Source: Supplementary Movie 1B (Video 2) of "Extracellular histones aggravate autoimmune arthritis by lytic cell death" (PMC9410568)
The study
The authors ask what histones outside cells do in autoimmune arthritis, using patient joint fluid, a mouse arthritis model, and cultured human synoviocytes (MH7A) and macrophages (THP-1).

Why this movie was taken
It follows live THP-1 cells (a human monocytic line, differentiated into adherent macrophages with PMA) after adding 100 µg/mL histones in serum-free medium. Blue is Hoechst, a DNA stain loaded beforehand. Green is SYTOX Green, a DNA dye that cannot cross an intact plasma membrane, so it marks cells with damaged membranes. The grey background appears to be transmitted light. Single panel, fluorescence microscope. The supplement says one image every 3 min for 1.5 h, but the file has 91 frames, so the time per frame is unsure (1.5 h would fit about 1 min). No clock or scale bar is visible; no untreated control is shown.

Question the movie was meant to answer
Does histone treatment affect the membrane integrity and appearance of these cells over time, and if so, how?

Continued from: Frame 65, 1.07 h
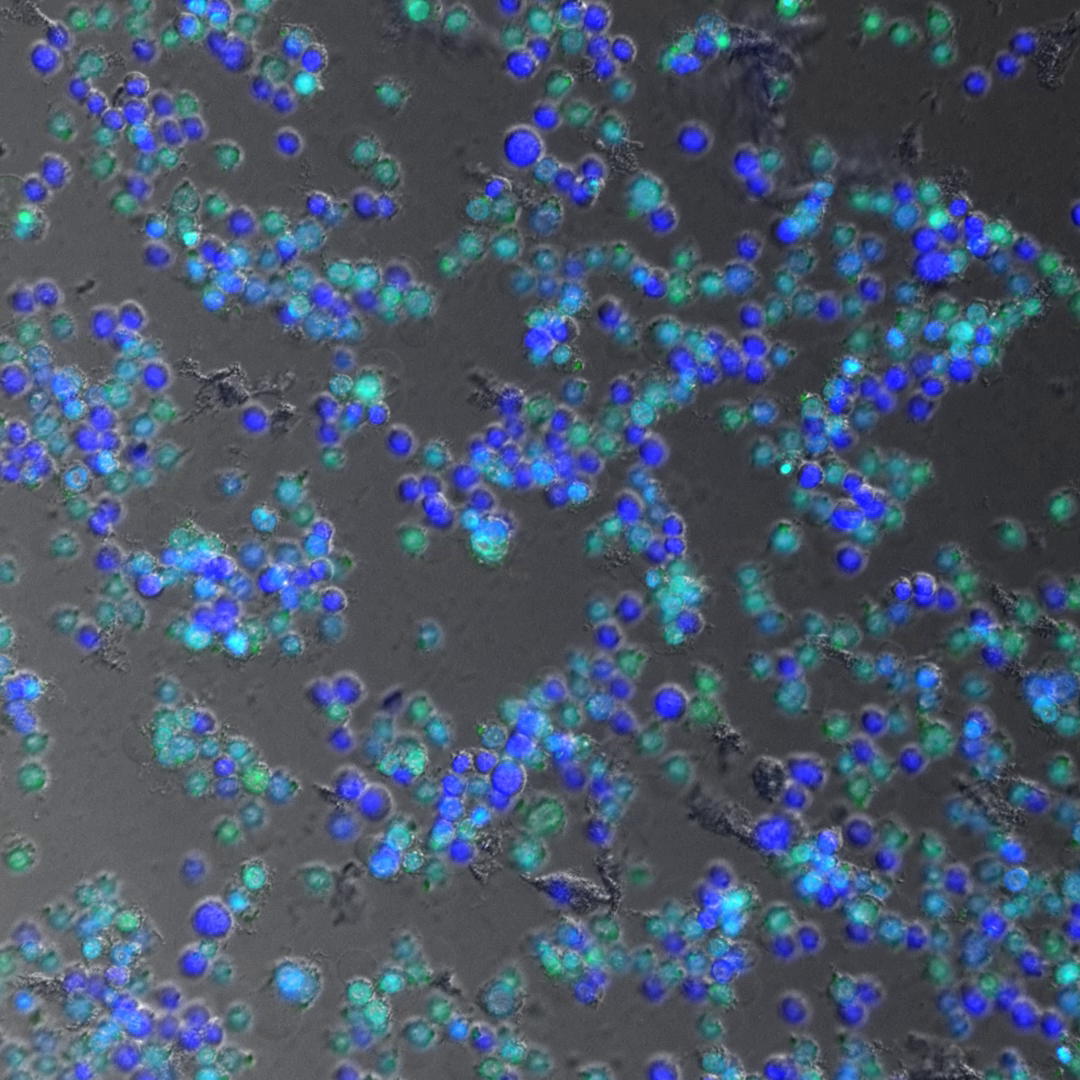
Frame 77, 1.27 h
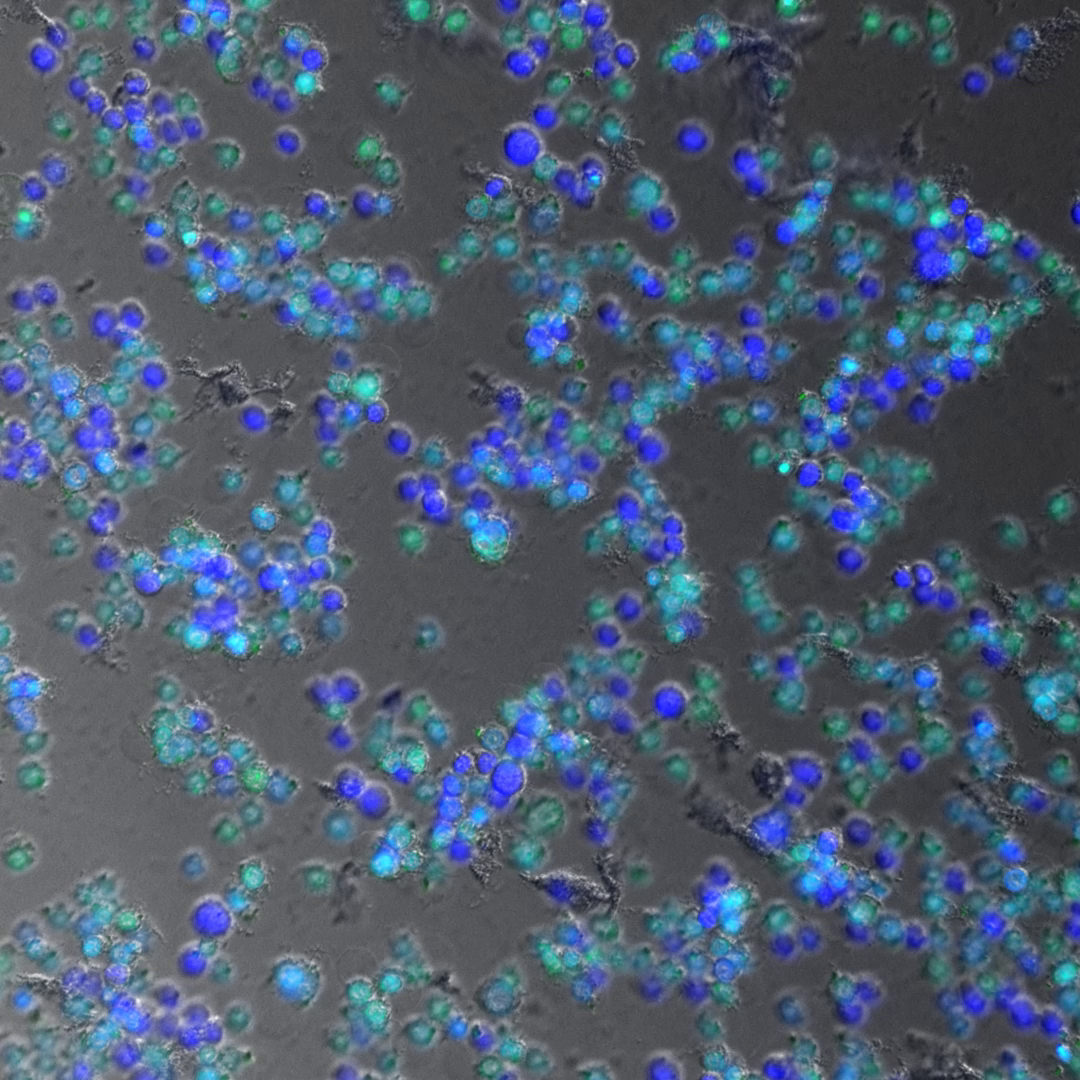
Histone-exposed THP-1 cells continue to lose barrier function one at a time, and nearly three quarters now admit SYTOX. A cell at the tip of a largely permeable cluster stays Hoechst-bright for most of the interval, then pales and mottles by 1.27 h with little SYTOX of its own. Elsewhere, an isolated pale cell and several cells in a tight group shift toward SYTOX, so the two steps still occur in the same order. Intact nuclei are now dimming and blurring as focus softens, so paling alone has become weaker evidence of injury than SYTOX.

The lag between the steps varies: one very large, isolated cell remains pale and mottled with limited SYTOX throughout. Its lesions may be small, or its larger DNA content may take longer to stain.

Several other very large cells and many ordinary ones still exclude SYTOX. New failures are now few, roughly 20 cells in this interval, perhaps because the remaining cells are more resistant or because aggregates and exposed DNA bind free histones. Permeable cells neither regain intact-type staining nor detach in large numbers.

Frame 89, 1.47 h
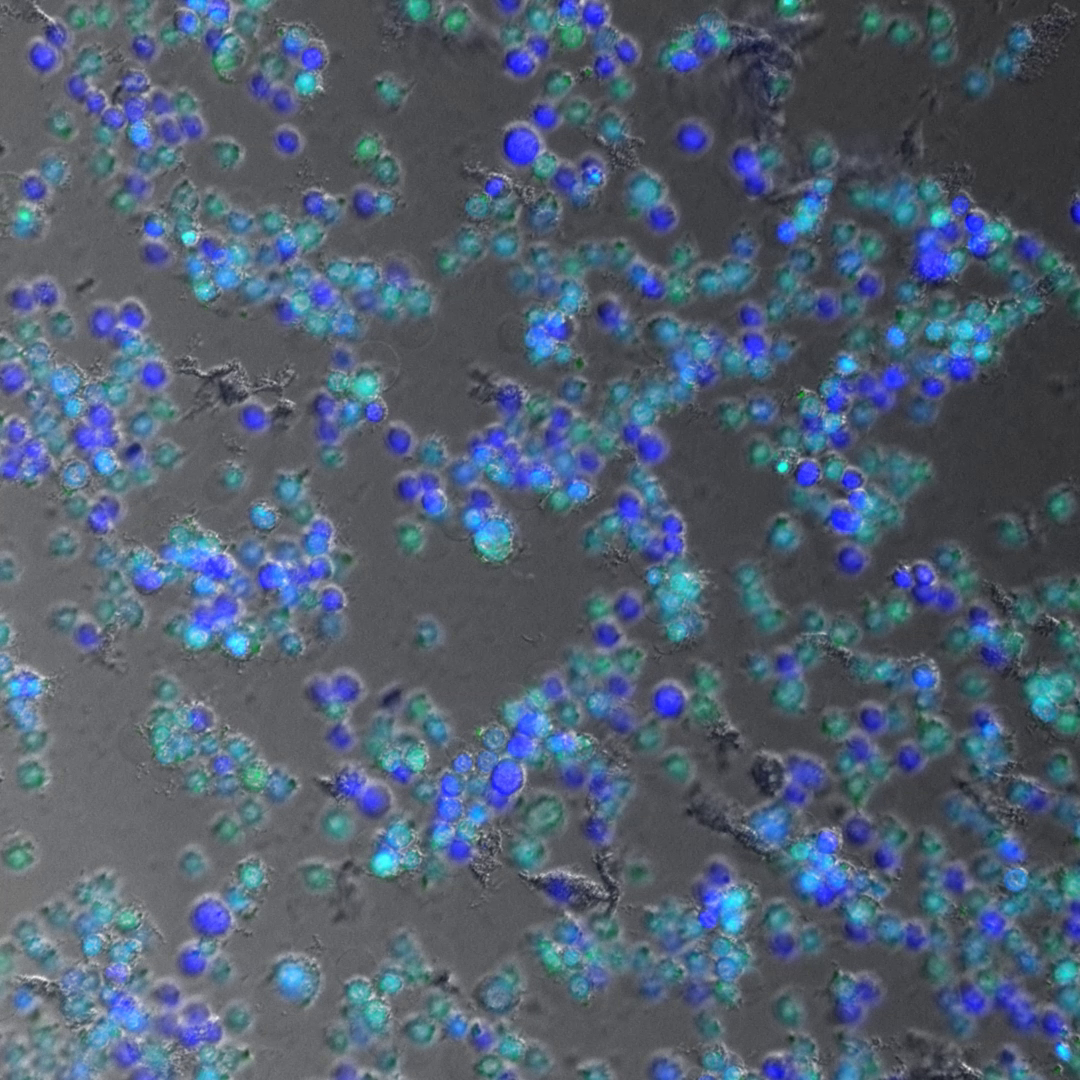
Histone-exposed THP-1 cells are still losing barrier function slowly as the recording nears its end, and roughly three quarters now admit SYTOX. In a row of three cells ending at an aggregate, the one touching it was already pale; the middle cell and then the outer one pale and take up SYTOX within this interval, so the lag between nuclear change and dye entry can be short. The outward order could mean a higher histone dose near the aggregate, but one row does not establish it. Several nuclei that were already mottled shift further toward SYTOX. In a piled clump, one cell that had been among the last to stay bright also becomes strongly SYTOX-positive.

A large cell or tight group touching an aggregate pales and mottles, while at least five very large cells elsewhere stay Hoechst-bright. Large cells thus seem to fail late and unevenly, perhaps through greater repair capacity or less histone per membrane area.

Faint balloon-like outlines persist beyond some dead cells, and most bodies stay attached, supporting gradual, mainly lytic injury. The remaining intact minority may be resistant or merely delayed. Without an untreated control, the movie alone cannot assign every death to histones.

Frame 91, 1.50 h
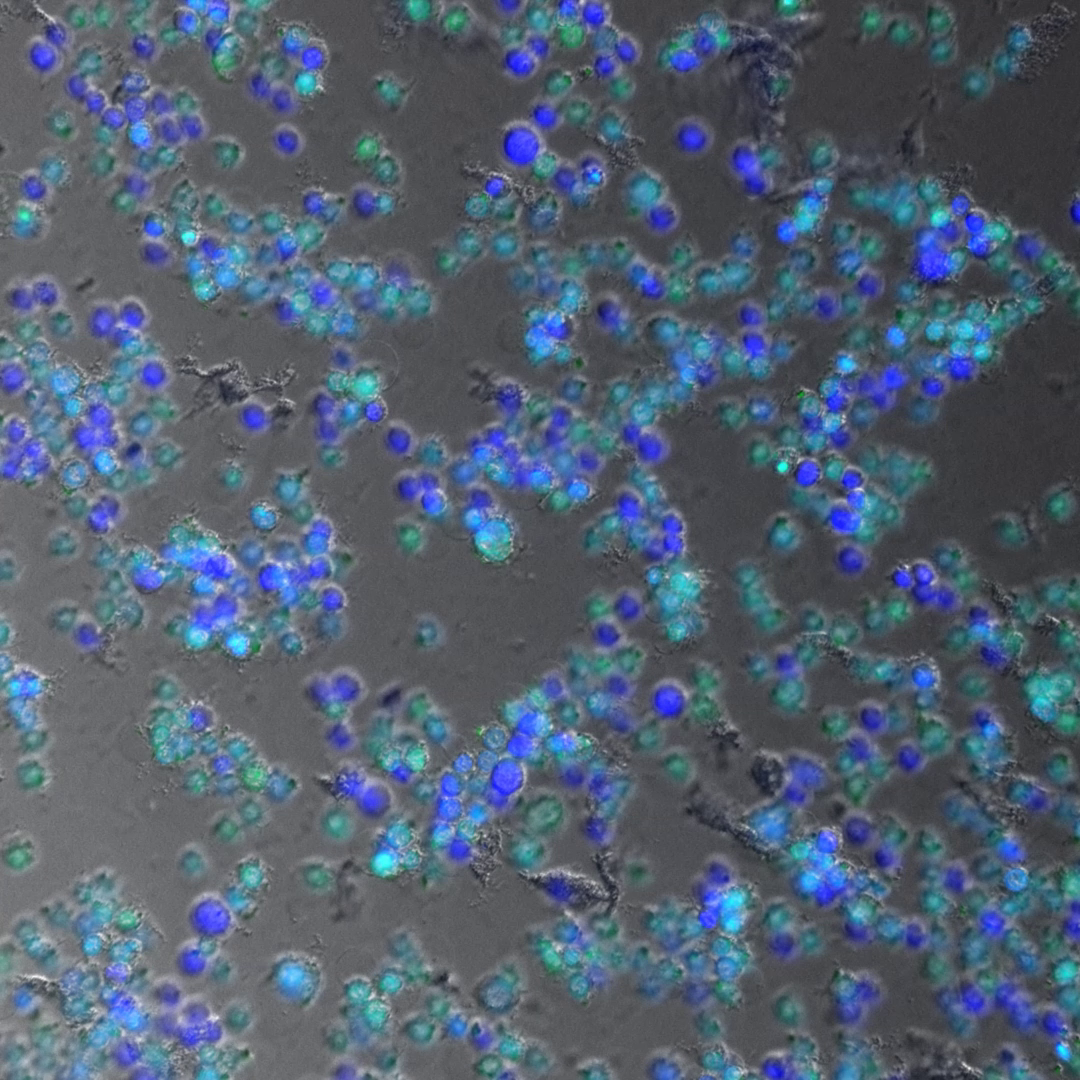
Over these last two frames, the THP-1 population shows no clear new membrane failure. Cells that were Hoechst-bright, including at least five very large ones, still exclude SYTOX, and permeable neighbours keep their pale, SYTOX-stained nuclei. So short an interval cannot show that killing has stopped, since earlier losses were scattered one by one over many minutes.

The end state still answers the question in part: under histone exposure, most cells have lost barrier function without visible recovery, while only about a quarter hold out, some even beside dead cells or aggregates. Dead bodies remain attached and mostly unfragmented, which fits gradual, largely lytic permeabilisation. The survivors probably differ in bound histone dose or membrane repair. The movie cannot separate direct membrane damage from receptor-driven death, and without an untreated control it cannot measure how much death serum-free culture or imaging adds.

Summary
THP-1 macrophage-like cells depend on the plasma membrane to hold ion gradients and exclude large or charged molecules. Histones bind membrane phospholipids, and other work shows they can permeabilise membranes and admit calcium (PMC5520745). At 0.00 h nearly all of about 650 cells exclude SYTOX. By 0.08 h around a hundred nuclei have swollen, paled and mottled in Hoechst, many with faint SYTOX at the edge. Dye entry then rises fast and slows: close to a third of cells admit SYTOX by 0.27 h, about half by 0.47 h, two thirds by 0.87 h and roughly three quarters by 1.50 h (times assume about 1 min per frame). Failure is scattered: when one cell fails says almost nothing about when its neighbours do. Nuclei usually swell minutes before SYTOX fills them, which fits small lesions passing ions and water before dye. Of about 200 cells permeable at 0.27 h, none regains intact-type staining, and most stay attached and unfragmented, favouring lytic injury. Granular clumps, probably histone aggregates, settle throughout. About a quarter of the cells still hold their barrier at the end.

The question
Partly answered. Under histone exposure, most cells lose membrane integrity progressively and without visible recovery: SYTOX goes from about a dozen cells or fragments at 0.00 h to about 200 cells at 0.27 h and roughly three quarters by 1.50 h. Appearance changes too: nuclei swell, pale and mottle, some cells show faint ballooned outlines, and only about one permeable nucleus in ten condenses. Late dimming and broadening are less reliable, because intact nuclei also dim and blur as focus softens. The steep early rise fits a histone effect. In the companion movie of MH7A synoviocytes, also given histones, SYTOX-positive nuclei rise only from about 2% to 14%, so the dyes and imaging need not permeabilise most cells, though the cell type differs. Neither movie shows an untreated control, so the share due to serum-free medium, dye or imaging is unmeasured. Nor can the movie separate direct permeabilisation from receptor-driven death, or exclude apoptosis in some cells.

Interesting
1. Nuclear swelling precedes SYTOX uptake. In about 70% of isolated cells that failed in the first 45 min, the nucleus enlarged before dye entry, typically by a third and some 5 min earlier, while total Hoechst held steady and fell only as SYTOX entered. Ion and water entry may loosen chromatin before dye can pass. The order is fairly sure, the cause is not. Single-cell traces with a calcium indicator and dyes of different sizes, with and without external calcium, would test it.

2. Very large cells seem to fail late: about six of ten stay Hoechst-bright at 1.50 h against a quarter of all cells, though one is already permeable at 0.27 h. Among ordinary nuclei, size does not predict when a cell fails. Greater repair capacity or less histone per membrane area could explain this. Confidence is low, as there are few such cells. Sorting by DNA content, labelling histones and blocking calcium-dependent repair would help.

3. Faint round outlines extend beyond some permeable cells (from about 0.4 h), probably ballooned membrane from lytic death, possibly pyroptosis. Another polycation, poly-L-lysine, makes THP-1 monocytes swell and cleave gasdermin D, though over 12 h on coated slides (PMC8951213). Ballooning is moderately likely; the pathway is a guess. A membrane dye, LDH release and gasdermin D-deficient cells could separate pyroptosis from direct lysis.

